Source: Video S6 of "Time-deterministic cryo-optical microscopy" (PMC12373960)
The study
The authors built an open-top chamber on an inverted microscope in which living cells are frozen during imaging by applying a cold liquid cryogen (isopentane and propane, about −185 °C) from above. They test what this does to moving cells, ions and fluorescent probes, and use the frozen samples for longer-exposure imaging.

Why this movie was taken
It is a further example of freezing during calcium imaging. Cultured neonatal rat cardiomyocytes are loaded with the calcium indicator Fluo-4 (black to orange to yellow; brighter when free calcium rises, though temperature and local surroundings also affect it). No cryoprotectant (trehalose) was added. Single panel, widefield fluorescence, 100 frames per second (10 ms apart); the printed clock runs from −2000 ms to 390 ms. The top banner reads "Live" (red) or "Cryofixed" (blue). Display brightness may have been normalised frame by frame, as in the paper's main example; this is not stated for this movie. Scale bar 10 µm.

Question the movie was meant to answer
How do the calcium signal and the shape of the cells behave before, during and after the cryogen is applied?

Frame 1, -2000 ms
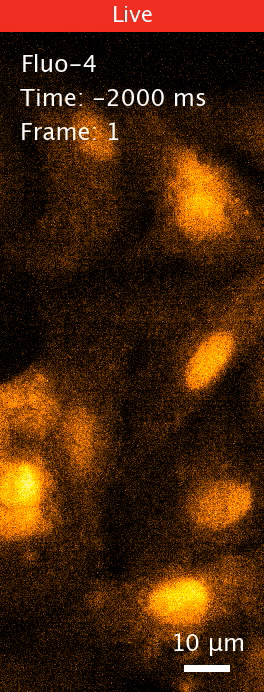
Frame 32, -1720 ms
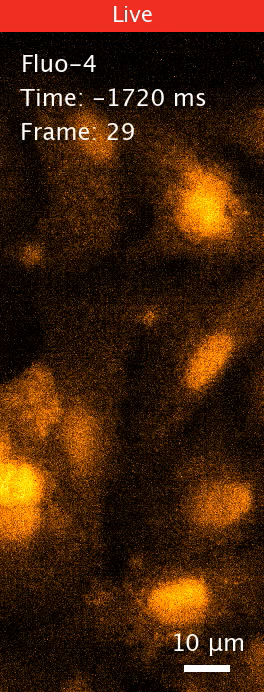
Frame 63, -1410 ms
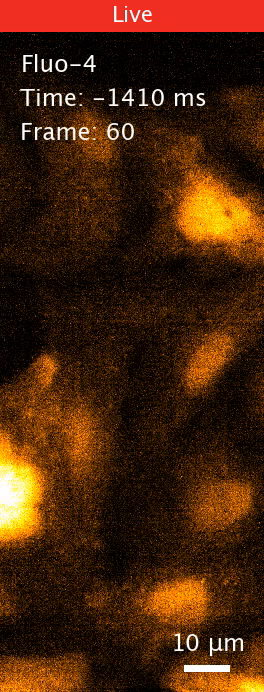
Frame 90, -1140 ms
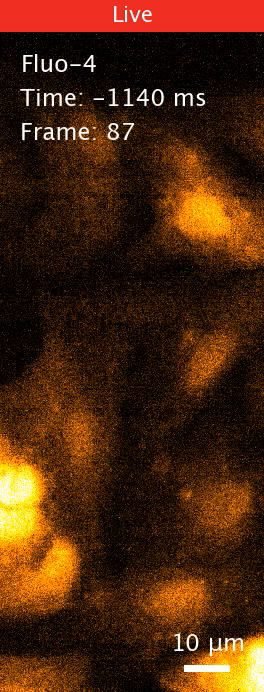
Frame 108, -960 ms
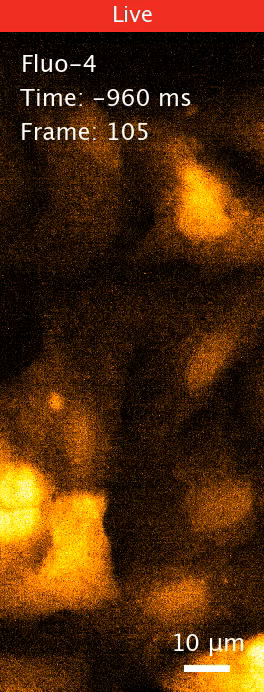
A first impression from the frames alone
A wave starts on a faint round spot that was there from the first frame and stays bright afterwards. Seen: the close-ups show a faint Fluo-4 spot roughly 4 µm across, left of the low oval nucleus, in the first frames and still there at -1410 ms. The release first seen near -410 ms appears at this place, within about 1-2 µm. The spot then stays a distinct bright body through -30 ms and in every frozen sheet, while nearby release origins clear within 100-150 ms. The notes do not link the two. Inference: a fixed structure (dye-rich organelle cluster, store-dense or thick region, small bleb or micronucleus) may mark a preferred initiation site. A faint band joins it to the low nucleus, which favours the right-hand cell as owner over the large left cell. Overlap by projection is possible.

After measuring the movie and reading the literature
Calcium wave starts beside, not on, bright spot
In the one case examined, a faint round spot that looked like the birthplace of a calcium wave is a fixed bright patch; the first calcium release appears about 3.7 micrometres away and reaches the spot 40 to 50 milliseconds later, although the strong second phase does begin on the spot's upper half.

What could not be tested comes first. One dye in widefield cannot say what the spot is, which of two overlapping cells made the first release, or whether the spot influences release. There is one spot and one wave.

The spot is real: a body about 4 µm wide, at the same place in the first second and after freezing, far above frame noise. It probably belongs to the right-hand cell, whose wave amplifies it.

The first release is not on it. It appears at -440 ms and is clear at -430 ms, 3.65 µm above the spot centre (bootstrap 3.51-3.84), where an artificial event placed on the spot would have been located to about 0.25 µm. The spot does not change in those frames; its half-rise follows 40-50 ms later. Live drift is at most 0.24 µm in areas free of printed text; my earlier, smaller value used a box containing text. This meets the first reader's own refutation condition.

One measurement goes the other way. The first focus stalls at about 40 display units, while the region between and the spot go on to 78-128. The signal newly added at -400 ms peaks 1.4-1.6 µm from the spot's centre, inside its edge. The reader's figure of 1-2 µm is therefore right for the strong phase. It may be a second, triggered release, or the same wave crossing a brighter region. The second is favoured because the rise relative to resting level is about 3.4-fold at the spot and 4.6-5.3-fold at most points of the block, but overlapping cells make these ratios approximate.

Lasting brightness is shared by the block: 86% of peak at the spot, 90-98% at block points. The origin's fall to 55% is largely the left cell decaying beneath it and proves nothing; its excess over the left cell persists into the frozen frames, which suggests, without proving, that it belongs to the right-hand cell.

Across this movie, 41 detected events show no preference for bright places (median percentile 0.54, 3 of 41 above 0.9), a weak test. In Video S1 one place released repeatedly with no fixed bright body.

The bath held 14.4 mM calcium to provoke waves. The authors attribute static uneven fluorescence to dye accumulation, and Fig. S6F shows this wave only from -360 ms. Recurring release sites are known. Nothing new is established.

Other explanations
1. Two-step start: a small release 3.65 µm away triggers, or coincides with, a stronger release beginning on the spot's upper half. For: origin stalls near 40 units, mid and spot grow to 78-128, and new signal at frame 164 peaks 1.4-1.6 µm from the spot centre. Against: the mid point already rises at frame 163 (29 units) while the spot is at 0, so the spread is continuous; a dye-rich region gives a larger rise for the same calcium, and F/F0 there is not raised. About 20%. A left-cell owner for the first release is part of this; the persisting excess at the origin argues against it but does not exclude it.

2. Spot is itself the first initiation site (first reader). Against: distance 3.65 µm with a 0.25 µm localisation error, 40-50 ms lag, no prior event. About 3%.

3. Spot is out-of-focus left-cell light. Against: amplified by the right-cell wave, not the left. About 1-2%.

4. Drift or display artefact. Against: live shifts up to 0.24 µm. Under 1%.

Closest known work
Nearest: PMC10205181 (passages opened): recurring spontaneous spark sites in rat ventricular myocytes, usually between rather than over RyR2 clusters. Same: spontaneous focal release with preferred places. Differs: adult cells, RyR2 maps, no dye-bright body.
PMC5852542 (passages opened): waves in Ca-overloaded rat myocytes start as local SR release and, in controls, initiate randomly along the cell. Differs: fluo-3, mainly adult cells, pH gradients.
PMC6107030 (passages opened): model in which release starts in RyR2-rich regions. Differs: simulation.
PMC12373960 (source, passages): dye accumulation makes static uneven patterns.
Left as new: nothing established; a two-step start near a dye-bright body is one unproven case.

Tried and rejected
Do origins in S6 favour bright places? All 41 automatically detected events: median local brightness percentile 0.54, 3 of 41 above 0.9, KS p = 0.93. The 22 I selected as focal: 0.57, 2 of 22 above 0.9, p = 0.85. Within 2 µm of 35 bright local maxima: 3 of 22 against 1.6 expected, p = 0.22. This shows no preference but is a weak test: it cannot exclude a modest one, not all events were checked by eye, and some detections merge large waves. One event (frame 120) does lie 1.8 µm from a bright maximum.
Withdrawn: the 0.15 px drift value (box included text) and the use of 0.55 retention as proof that the origin cleared. 
Spot-to-annulus ratio not used: the annulus includes the left cell.
Positive controls: injected event found on the spot; a 3 px shift applied on top of the natural shift read back as 3.25 px; spot ranks 0.9999 locally in brightness.
Side observations: small release at frame 51, (83, 580), 2.4 µm from the origin and about 5.4 µm from the spot; place (150, 316-317) released at frames 30 and 172, with low local contrast of about 2. S1 also shows repeated release at one place.

